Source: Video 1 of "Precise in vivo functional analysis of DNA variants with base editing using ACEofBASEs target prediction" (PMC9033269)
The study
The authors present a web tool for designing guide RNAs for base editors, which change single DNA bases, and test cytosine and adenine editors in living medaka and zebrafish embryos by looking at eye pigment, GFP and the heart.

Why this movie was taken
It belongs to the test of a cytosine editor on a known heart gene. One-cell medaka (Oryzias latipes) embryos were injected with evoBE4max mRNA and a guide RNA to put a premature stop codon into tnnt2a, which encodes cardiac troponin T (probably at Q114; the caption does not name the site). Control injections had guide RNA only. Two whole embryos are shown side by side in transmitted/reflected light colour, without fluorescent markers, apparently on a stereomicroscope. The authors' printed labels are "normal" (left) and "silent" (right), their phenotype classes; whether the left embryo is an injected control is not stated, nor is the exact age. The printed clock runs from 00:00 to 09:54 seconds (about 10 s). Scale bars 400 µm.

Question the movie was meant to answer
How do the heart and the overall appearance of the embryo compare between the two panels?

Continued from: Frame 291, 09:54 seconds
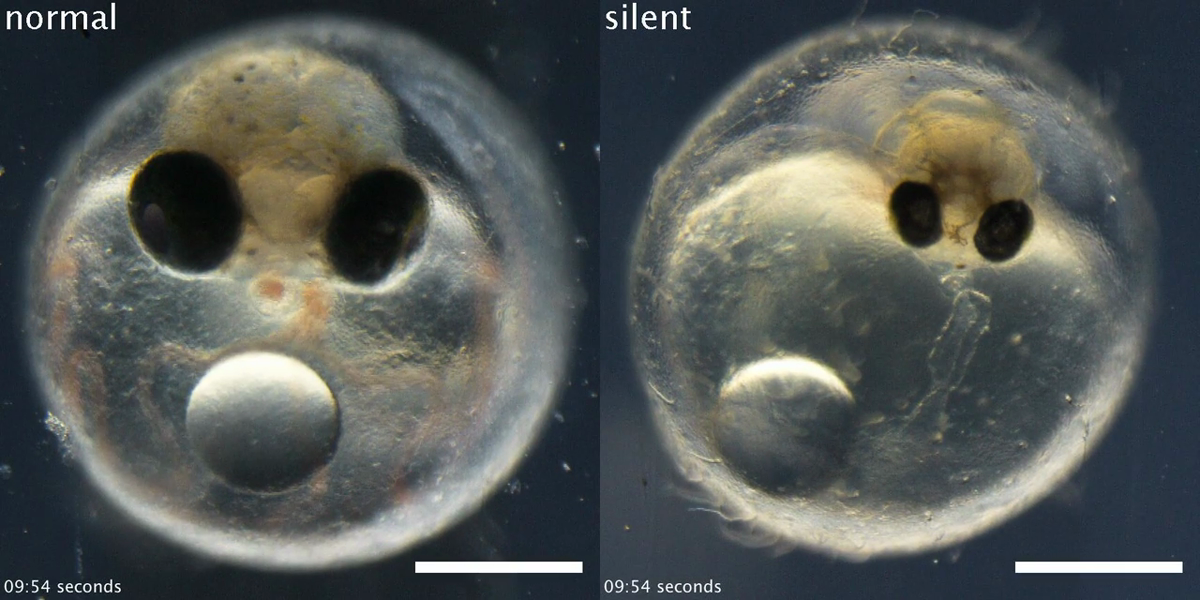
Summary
The normal medaka heart works as a two-chamber pump in series. Yolk veins load the atrium, the atrium fills the ventricle, and the ventricle ejects. Red cells mark each step: the ventricle is full at 00:23, reduced to a small core at 00:33, and in similar mid-ejection phases at 02:07, 07:04 and 09:54. It fills 18 times in 9.9 s, 0.55 s apart on average, near 109 beats per minute. Filling takes about 0.15 s, and ejection to a faint core about 0.3 s. One interval, from 07:23 to 08:01, is slightly longer at about 0.6 s.

The silent heart is a thin-walled, bloodless tube that is not fully still. It twitches about 20 times, roughly 0.5 s apart (near 119 per minute), with wall shifts of about 2 µm, strongest in its inflow half and easily missed by eye. Nothing nearby moves with it, and no blood is moved. Rhythm therefore persists while force has almost gone. Troponin T normally lets calcium switch on actin–myosin shortening, so its loss could leave a built, paced heart without useful force. The movie shows neither calcium, sarcomeres nor genotype.

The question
The movie answers this clearly for these two embryos, but only partly for the gene. The normal heart is compact, filled with blood and beating regularly (00:00, 00:23, 02:07 and throughout). The silent heart is an extended, apparently unlooped tube that pumps nothing visible, yet makes tiny regular twitches (for example 00:14–00:18, 04:48 and 08:20). "Silent" here thus means no pumping rather than no movement. The silent embryo also has a smaller head, eyes about half as wide, and no obvious blood or moving cells over its yolk. This matches expected troponin T loss, probably incomplete, but one pair without stated genotype, age or control status cannot establish cause.

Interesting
1. The silent heart keeps a near-normal rate with almost no stroke. Residual troponin T from mosaic or incomplete editing could explain the twitches, since partial tnnt2a knockdown in zebrafish weakens contraction (PMC3825550); in arrested zebrafish tnnt2a mutants, calcium waves still cross the heart (PMC6918781). Sure of rhythmic movement, unsure of its source. Test: image calcium and wall motion together, then sequence the same hearts.

2. The silent tube and its inflow arms together span about 0.4 mm, the tube itself about 0.24 mm. Weak contraction could impair shape, or pericardial oedema could stretch the heart, but zebrafish hearts silenced by tnnt2a knockdown still loop early (PMC8354640). A medaka versican mutant has an unlooped tube and no blood flow despite continuous heartbeats (PMC6603046). Fairly sure of the shape, unsure of the mechanism. Test: follow heart shape from tube stage, and compare with acute myosin inhibition or drained oedema.

3. The normal ventricle often keeps a small core of red cells late in ejection (00:33, 03:56). The visible pool falls to about a fifth of its full area. This could be incomplete ejection, or blood at the outflow overlying the chamber. Moderately sure of the core, unsure of its cause. Test: fast light-sheet imaging of labelled red cells and myocardium.

4. The silent embryo's eyes are small yet darkly pigmented, so pigment differentiation has progressed despite reduced growth. General delay, editing toxicity or poor circulation could contribute. Sure of the difference, unsure of its cause. Test: stage-match siblings, sequence them, inject editor with a neutral guide, and compare with stable tnnt2a mutants.

